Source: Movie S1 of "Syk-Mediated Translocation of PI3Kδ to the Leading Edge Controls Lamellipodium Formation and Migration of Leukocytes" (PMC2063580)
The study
The authors use HL-60 cells, a human myeloid line, differentiated into neutrophil-like cells (dHL-60). They test what Syk, and its tyrosine 323 (a binding site for the p85 subunit of PI3K), does in cell polarity and in migration that depends on β2 integrins.

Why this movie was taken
It shows the control condition of the migration assay, cells transiently expressing normal Syk fused to EGFP; a companion movie shows a Syk Y323F mutant. Green is EGFP-Syk, so it marks both the transfected cell and where the fusion protein is. The grey image appears to be transmitted light and also shows cells without visible green. Cells are in an IBIDI µ-slide coated with fibrinogen, a β2 integrin ligand, in a gradient of 10 nM fMLP, a chemoattractant. The gradient direction is not marked in the frames shown. Single panel, one image every 30 s, 23 frames in the file; no printed clock or scale bar.

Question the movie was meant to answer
How does a cell expressing EGFP-Syk change shape, form protrusions and move, if at all, on fibrinogen in an fMLP gradient?

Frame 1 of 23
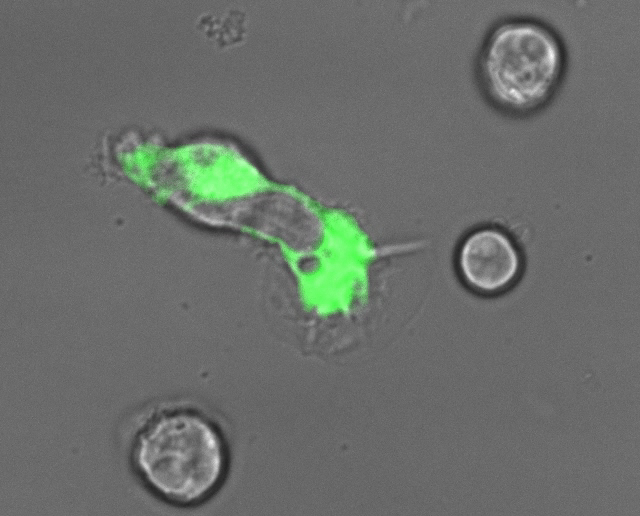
The EGFP-Syk cell is already polarised and spread on fibrinogen, apparently with a front and a rear, though one frame cannot show movement. At one end a thin, ruffled lamella fans out well beyond the bright cell body, as expected of an actin-driven leading edge. The opposite end is narrow and crumpled, probably a uropod with retraction fibres. EGFP-Syk fills the cytoplasm at both ends and is absent from a long grey body between them, most likely the nucleus, and from a small vacuole near the front. No EGFP-Syk registers in the lamella, but the lamella holds little cytoplasm and faint signal seems to be cut to zero in this display, so this doesn't argue against Syk acting there. A stiff-looking spike projects from the flank near the front.

In neutrophils, fMLP receptors signal through Gi and PI3K to bias actin assembly to one side, while β2 integrins grip fibrinogen and signal through Syk. Phosphorylated Y323 can bind p85, potentially linking adhesion to PI3K and polarity. This control asks how a cell with normal Syk protrudes and moves.

The three neighbours without visible EGFP remain round, one with a slight membrane fringe, probably because they are weakly adherent or poorly responsive. They cannot isolate Syk's effect, since they presumably have endogenous Syk.

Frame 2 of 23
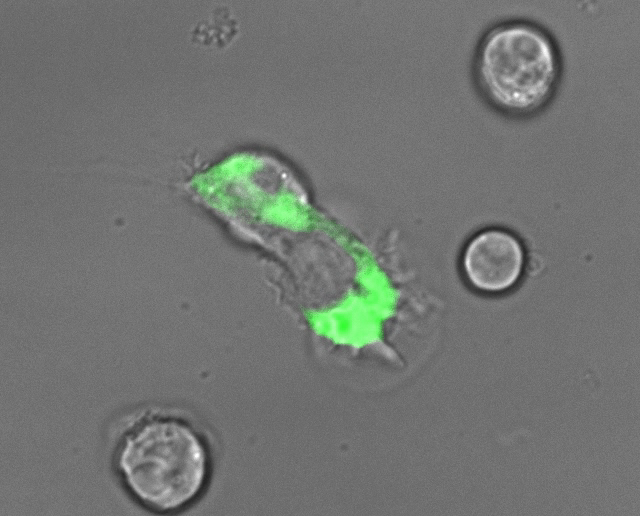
The EGFP-Syk cell is crawling with its lamella in front, which confirms the polarity inferred earlier. Its rear has advanced by roughly the diameter of a round neighbour in 30 s, farther than the lamella edge, so the cell has shortened. Long, thin retraction fibres now trail from the tapered rear, showing that most of it has let go of the fibrinogen while a few attachments lag. Myosin II contraction and β2 integrin release probably drive this, though neither is visible here.

At the front, a thin lamella still extends beyond the bright cytoplasm, and ruffles have spread along the flank, so protrusion continues as the rear catches up. The presumed nucleus has moved forward and become shorter and broader, pushing cytoplasm into a strip along one side. EGFP-Syk follows this rearrangement; its brighter front probably reflects thicker cytoplasm, so recruitment cannot be inferred. A stiff spike now points forward, but whether it is the earlier one is unclear.

The neighbours remain round, without comparable crawling.

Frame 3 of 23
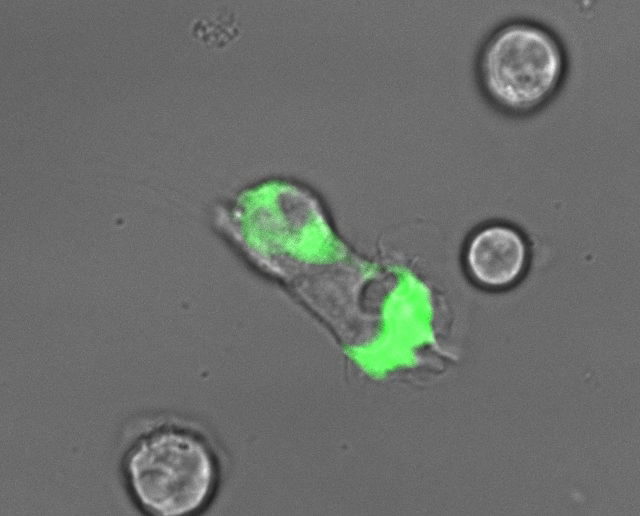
The EGFP-Syk cell keeps crawling the same way, and now its front and rear advance by similar amounts, roughly half a round neighbour's diameter, so the shortening seen earlier has not continued. EGFP-Syk-filled cytoplasm has moved into ground that the lamella had just covered, leaving a narrower ruffled margin ahead. A thin new veil spreads from the flank near the front, probably actin-driven, so protrusion is not confined to the tip. The rear has rounded up and its retraction fibres have faded, consistent with further β2 integrin release and contraction.

Inside, the presumed nucleus looks longer again, and a sharply rimmed round body excluding EGFP-Syk now sits between it and the front. This is probably a vacuole, though a nuclear lobe is possible. Syk-containing cytoplasm beside it has been squeezed to a thin neck, leaving bright front and rear pools; this partition explains the pattern without selective recruitment.

The neighbours still do not crawl.

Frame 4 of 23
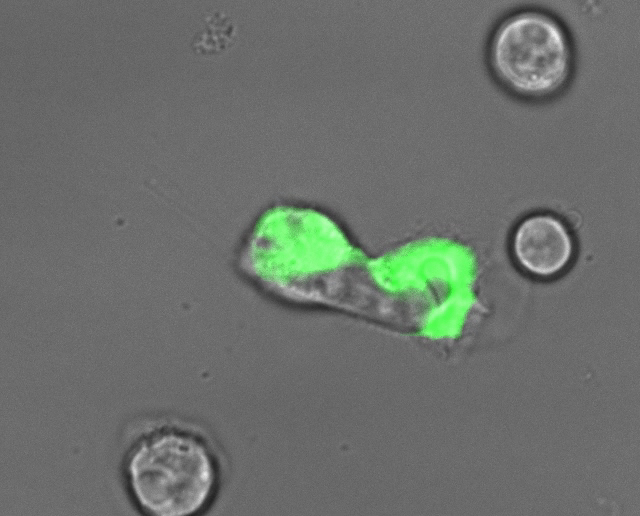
The EGFP-Syk cell is turning while it crawls, apparently by letting a flank protrusion take over as its front. The side that put out the thin veil last frame has now filled with EGFP-Syk-bearing cytoplasm, while the opposite corner of the old front has drawn back, swinging the cell's axis by roughly 25-30°. Probably new actin assembly won on one side as it lost support on the other; whether this steers up the fMLP gradient can't be judged. A very faint, broad lamella reaches toward the nearest round neighbour.

The rear has followed and rounded further, leaving a thin fibre behind on the fibrinogen. The presumed nucleus now lies along the opposite flank, and EGFP-Syk overlaps much of the round body, consistent with cytoplasm rearranging in depth rather than Syk recruitment.

The nearest neighbour has shifted almost its own diameter and the farther one slightly, both still round, so they were probably nudged or drifting on weak adhesion rather than crawling.

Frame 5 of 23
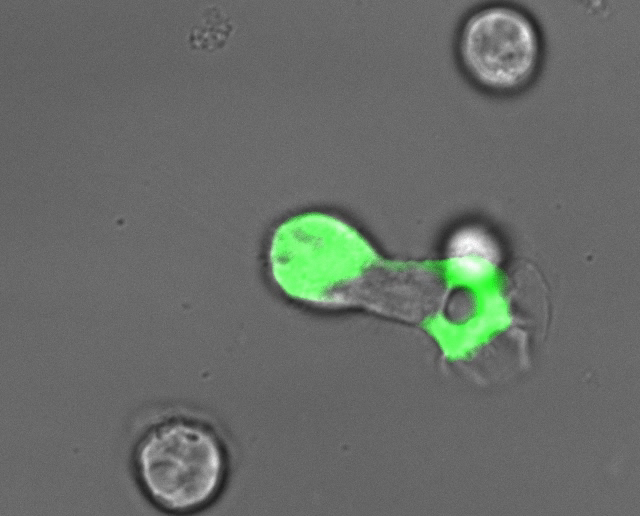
The EGFP-Syk cell keeps crawling, but the side taking over in the last interval has not kept control. The flank nearer the neighbour has drawn in, while the corner that had retreated pushes out again, so the turn has stalled. Its thin lamella now fans out in two lobes with creases between them, probably competing zones of actin assembly. Its Syk-bearing front advances about two-thirds of a small round neighbour's diameter and its rear somewhat under half, so the cell lengthens slightly; release at the rear is probably no longer quite keeping pace with protrusion.

The smooth, bulbous rear is probably thick and contracted. A narrow Syk-filled strip beside the presumed nucleus still links it to the front pool. The round body again excludes EGFP-Syk and is separate from the nucleus, favouring a vacuole. The lamella remains without clear signal, so recruitment is still untested.

The nearest neighbour has moved against the crawl and now overlaps the cell's front, bright and out of focus, so probably above it. The farther one shifted similarly but less, which favours drift over attraction, though rearward surface flow may contribute.

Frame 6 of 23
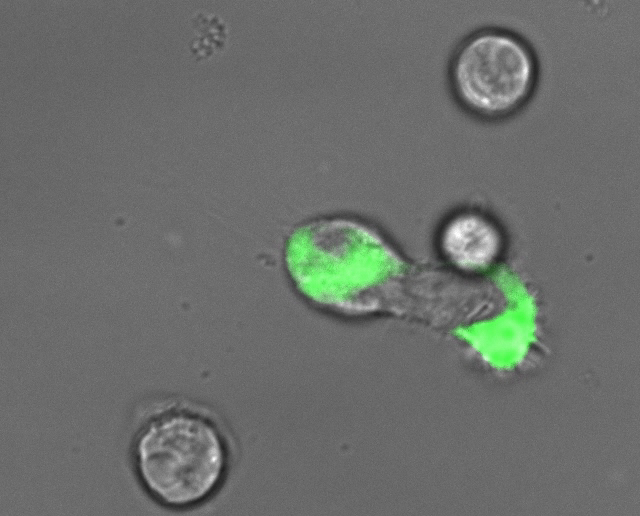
The EGFP-Syk cell keeps hauling its body forward while its leading lamella collapses. The rear gains about a quarter of the small neighbour's diameter, and Syk-bearing cytoplasm moves about half a diameter into ground the lamella covered. Instead of the two-lobed fan, short spikes now fringe the front. Probably sheet-like actin assembly has paused and the membrane has drawn back onto filopodia or retraction fibres, although a focus change may hide some lamella.

The presumed nucleus has pushed forward against the front pool, most of which now lies on the side away from the neighbour. The flank strip has almost gone, and the round vacuole-like body has given way to a narrow refractile slit between the presumed nucleus and the front pool, as if it had been squeezed flat, though it may instead have moved or left the focal plane. The rear now shows a Syk-free patch on its flank, which fits a shifted optical section or organelles excluding cytoplasm, so Syk loss cannot be inferred.

The small neighbour, now sharper, barely moves as the cell passes, while the farther one shifts substantially. That weakens shared drift as a full explanation; contact may be holding it.

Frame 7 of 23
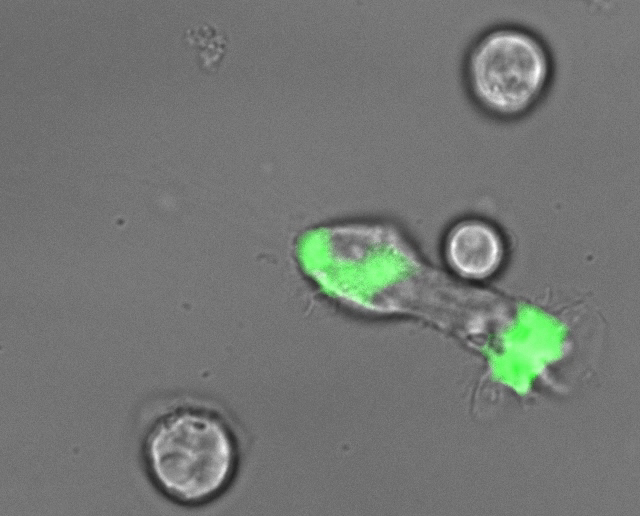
The EGFP-Syk cell restarts protrusion and stretches: its front cytoplasm advances about half the small neighbour's diameter while the rear gains much less. A thin lamella fans out again ahead of the Syk-filled front, with another veil at its flank, so the collapse was brief. Sheet-like actin assembly has probably resumed among the spikes that remain, although a focus shift may exaggerate the recovery. The slower rear suggests that adhesion or lagging contraction now limits advance, and fine fibres along its flank fit lingering contacts with the fibrinogen.

The presumed nucleus has lengthened within the narrow waist beside the neighbour. The Syk-bearing arm on the neighbour's side has gone as front cytoplasm gathers into a compact pool, and a small rimmed body, perhaps the vacuole, lies behind it. The rear's larger Syk-free area could be organelles or a shifted optical section.

The two larger round neighbours shift by about a quarter of the small one's diameter along the crawl, while the small one, against the waist, barely moves and not in the same direction. None extends a crawling front, so drift of loosely attached cells still fits the larger two, with contact perhaps holding the small one.

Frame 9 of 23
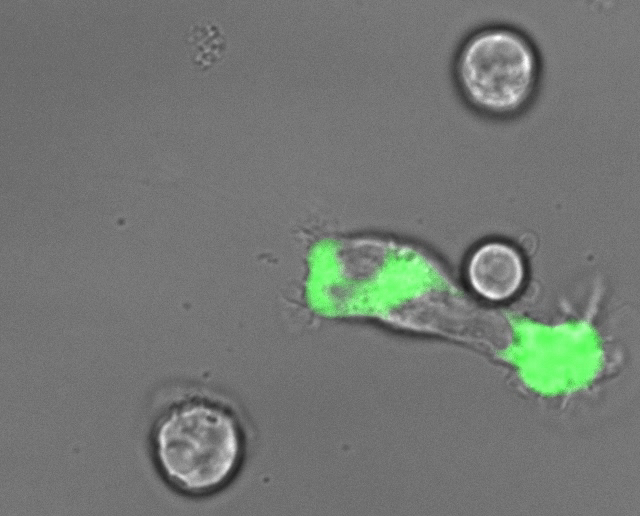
The EGFP-Syk cell keeps stretching because its front outpaces its rear. Front cytoplasm gains about two-thirds of the small neighbour's diameter in two similar steps, while the rear steps forward by about a quarter and then stalls. The rear, round before, is now squared off with fine fibres at both corners, so lingering β2 integrin attachments to fibrinogen probably resist its contraction.

At the front, the broad lamella has given way to a bulging, Syk-filled lobe with spikes and small ruffles, probably because cytoplasm flowed into ground the lamella had claimed. The presumed nucleus now lies as a smooth tongue against this lobe in the narrow waist. Rear signal dipped and recovered as the Syk-free area grew and shrank, more consistent with focus and organelle movement than Syk loss and return.

The small neighbour moves nearly half its diameter with the crawl, mostly in the first 30 s, while the other two show no shared path. This weakens the drift explanation and suggests contact is carrying it along; rounded blebs mark its far side.

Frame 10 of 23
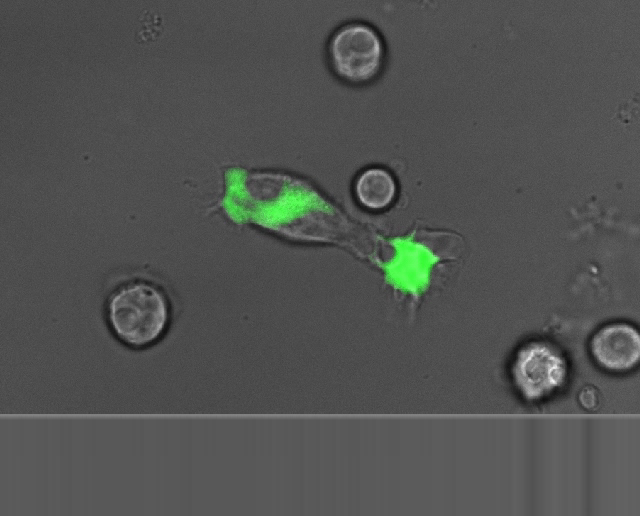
The EGFP-Syk cell is still stretching because its front advances while its rear barely moves. The view has zoomed out, so I judge movement against the far round neighbours and debris, which hardly shift. The new cells come from the wider field and have not arrived.

A thin, smooth-edged lobe now extends from the front on the neighbour's side, probably a new actin-driven lamella, although a bleb would also have a smooth rim. Spikes persist on the opposite flank. The front pool moves forward about a third of the small neighbour's diameter and becomes more compact, while the waist narrows. The rear stays pinned by its corner fibres, consistent with β2 integrin attachments slow to release.

A round Syk-free body now indents the back of the front pool, perhaps the vacuole or a nuclear lobe. Syk signal is weak or absent in the thin lobe, so recruitment remains unproven.

The small neighbour moves about half its diameter forward, but a gap now separates it from the waist, so continued carrying by contact is less certain.

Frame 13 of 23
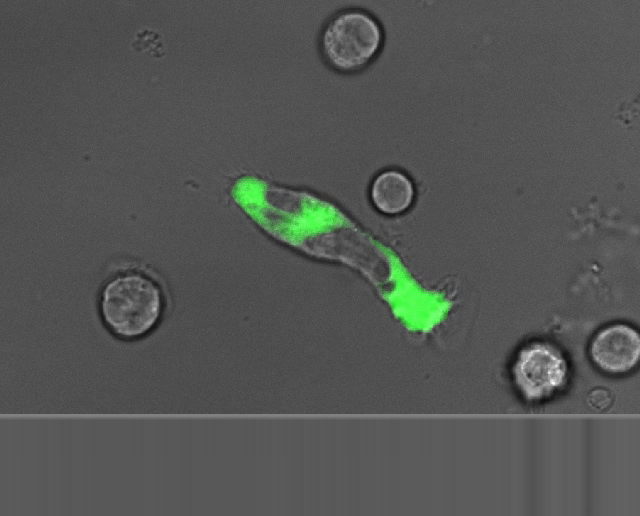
The EGFP-Syk cell bends its front away from the small neighbour and starts freeing its rear only in the last 30 s. The smooth lobe did not become the new front. It is gone within 30 s, while the Syk-filled front pushes on beside it by about two-thirds of a small-neighbour diameter in the first minute, narrowing and turning away as it goes. In the last 30 s the front broadens and gains about a third more. Small ruffles and a faint veil at its edge fit competing actin protrusions, one of which won.

The rear changes shape but makes no net gain until the last step, when it advances about a third of a diameter as it rounds up. Its fine fibres shorten, probably because β2 integrin contacts yield to contraction.

The presumed nucleus now extends as a blunt tongue into a wider waist, so it is probably being squeezed forward. A small Syk-free body beside its tip favours a separate vacuole. A Syk-bearing strip again links the front and rear pools, so cytoplasm redistribution is sufficient to explain the pattern.

The small neighbour shifts forward without clear contact, so carrying remains doubtful.

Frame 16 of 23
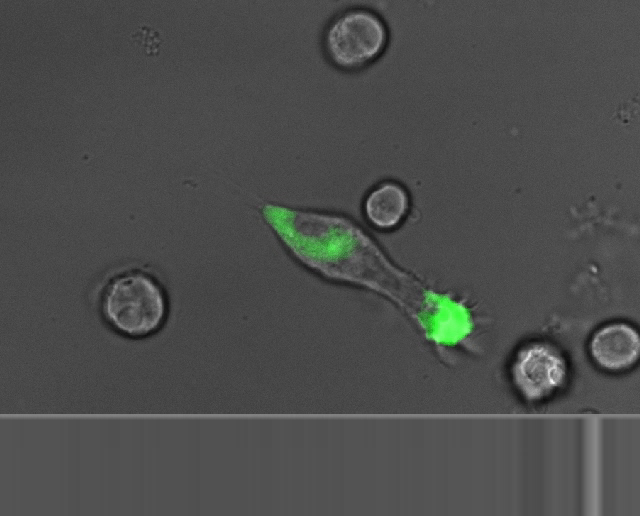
The EGFP-Syk cell overstretches, then frees its rear in one recoil. For 30 s the rear holds almost still, so the release inferred earlier stalled. It then draws into a thin tail with a rounded, Syk-free tip before jumping forward by over one small-neighbour diameter, leaving a long retraction fibre. Lingering β2 integrin contacts probably yielded to contraction and stored tension.

The front advances more steadily. A Syk-filled side lobe bulges toward the small neighbour but vanishes within 30 s, probably because the main front outcompeted it. The front's thin veil gives way to spikes around a compact pool.

The presumed nucleus appears to follow into the neck, displacing its Syk-bearing strip. Rear signal drops and stays low while the front remains bright. This favours the front, but cytoplasm thickness, focus and a saturated front could explain it without recruitment.

The small neighbour shifts back toward the passing flank, further weakening the carrying explanation.

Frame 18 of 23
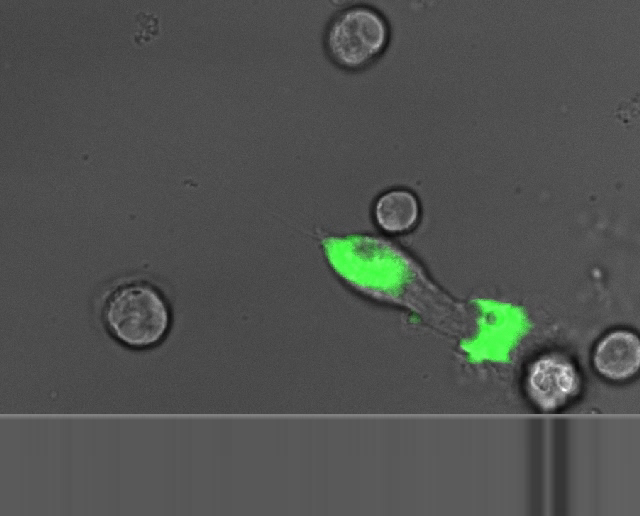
The EGFP-Syk cell now crawls with its front and rear coupled again, and its front reopens into a lamella. The rear advances just over half a small-neighbour diameter, then almost a full one, slightly outpacing the front, so the cell shortens a little. A retraction fibre still trails from its pointed tip, so β2 integrin contacts are probably yielding to contraction more readily than before the recoil.

The front first smooths into a compact cap with few spikes, then fans into a broad, angular lobe bordered by a thin ruffled veil, probably as sheet-like actin assembly resumes. The presumed nucleus pushes a blunt end into the neck and cups the front pool; a small Syk-free body then appears within that pool, probably the vacuole. A tiny Syk-bearing bud, perhaps a bleb, appears on the waist flank.

Rear EGFP-Syk brightens abruptly in the last 30 s while the front stays saturated. That undercuts the earlier hint of front enrichment: thickening after rear contraction, or a focus or detection change, is likelier than recruitment.

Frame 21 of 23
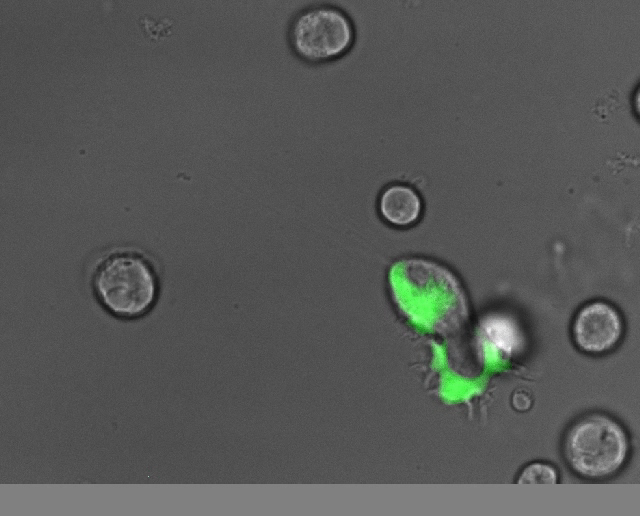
The EGFP-Syk cell shortens by about a third and swings its front away from a round cell in its path. Its rear gains almost one small-neighbour diameter in the first 30 s, then about half a diameter per step, rounding into a smooth oval as the long fibre trails. Its front meets the obstacle, broadens sideways, stalls for a step, then advances along the free side. There a wide, thin veil gives way to spikes as cytoplasm fills in, so actin assembly probably persisted where the path was open, though fMLP could also contribute to the turn.

The obstacle moves back over the front and blurs brightly, so the cell probably slides beneath it, as with the small neighbour earlier. No engulfment is evident.

The presumed nucleus pushes forward, moulding the front pool into a horseshoe. EGFP-Syk dims at both ends together, then recovers; the dimmer, less saturated frame shows no clear front excess, further weakening recruitment.

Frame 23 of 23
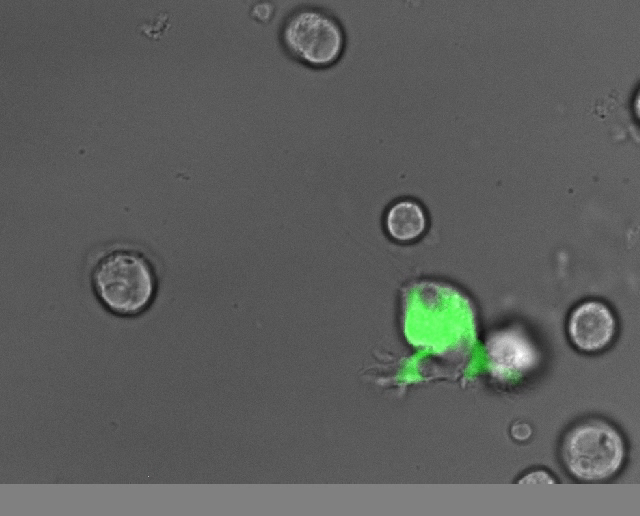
The EGFP-Syk cell stalls, loses its single compact front and draws most of its cytoplasm back into a rounding body. Within 30 s the horseshoe of Syk-bearing cytoplasm largely empties, leaving a broad, crumpled lamella fringed with spikes. The lamella then retracts to a thin edge between two Syk-filled arms, one along the open side and one at the obstacle. The rear still advances by about half a small-neighbour diameter in the first 30 s but only about a quarter in the second, so contraction probably continues while competing actin fronts pull apart.

The obstacle now shifts forward with its arm, and a Syk patch shows at its far side. This suggests pushing or attachment, so my sliding-beneath reading is less certain.

EGFP-Syk now covers most of the thickened body and obscures the presumed nucleus, again tracking cytoplasm rather than a protruding edge. Overall, this control cell polarises and crawls persistently with repeated front renewal, but the unmarked gradient leaves chemotaxis unproven, and Syk's role needs the Y323F comparison.

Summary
In neutrophil-like cells, fMLP signalling through Gi and PI3K biases actin assembly to a front, while β2 integrins grip fibrinogen and signal through Syk. In mice, leukocytes without Syk attach under fMLP but do not sustain β2 integrin adhesion or spread well (PMC2217554). Myosin contraction then brings up the rear. This movie shows the resulting movements, not these molecules' activities.

The EGFP-Syk cell starts polarised and crawls with its lamella leading by 0.5 min. A flank protrusion briefly turns it at 1.5 min, then loses control by 2 min. The lamella collapses to spikes at 2.5 min and reopens at 3 min. From about 2 to 7 min the front mostly outruns a rear that probably stays attached, so the cell lengthens by about 60%. The rear recoils between 7 and 7.5 min, leaving a retraction fibre, and the lamella reopens by 8.5 min. After meeting a round cell, the front turns aside by 10 min, then splits into two arms by 11 min as the body rounds. EGFP-Syk fills cytoplasm throughout, with no convincing recruitment to protrusions.

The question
The movie answers this partly. The EGFP-Syk cell clearly moves, with a net advance of about eight small-neighbour diameters in 11 min in one general direction before stalling. It alternates between broad lamellae (frames 1, 5, 7, 18) and spiky, compact fronts (6, 16), stretches while its rear lags (5–15), recoils (16), and turns and splits beside another cell (21–23). Side lobes repeatedly appear and are lost, so the cell keeps one dominant front until the end.

It does not show chemotaxis, because the gradient is unmarked. Nor does it show Syk dependence alone. In the companion Y323F movie, the cell shown sends out lamellae and ruffles on changing sides but stays in place for 8 min. That fits a role for Y323 in keeping one front, but it is one cell against one. Signal saturation in the pools, loss of faint signal in the lamellae, cell thickness and focus changes leave local Syk recruitment unresolved.

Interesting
1. The presumed nucleus pushes into the front pool (frames 9, 16, 21), sometimes nearly separating front and rear cytoplasm. Rear contraction may drive it forward and hinder mixing between the pools. In other work, leukocytes in tissue often carry the nucleus forward as a probe for the easiest path (PMC12307229), but this cell is on an open surface. A second Syk-free body stays in the rear through most frames from 6 to 23 and could be another nuclear lobe, or a vacuole. The shape change is clear; identity and effect are uncertain. A live DNA dye, with photobleaching of EGFP in one pool, would test both.

2. The front switches between sheets and spikes within 30–60 s. Spikes could be new filopodia or fibres left by retracting membrane. I am fairly sure of the switching, unsure of its cause. Faster imaging with an actin marker, with and without Arp2/3 inhibition, could separate these.

3. The front splits beside a round cell, and a Syk-bearing patch appears at that cell's far side (frame 23). This could be an arm reaching around or beneath it, adhesion, or early engulfment; confidence is low for each. Three-dimensional imaging with labelled membranes, and inert beads as obstacles, would distinguish them and test whether contact causes splitting.

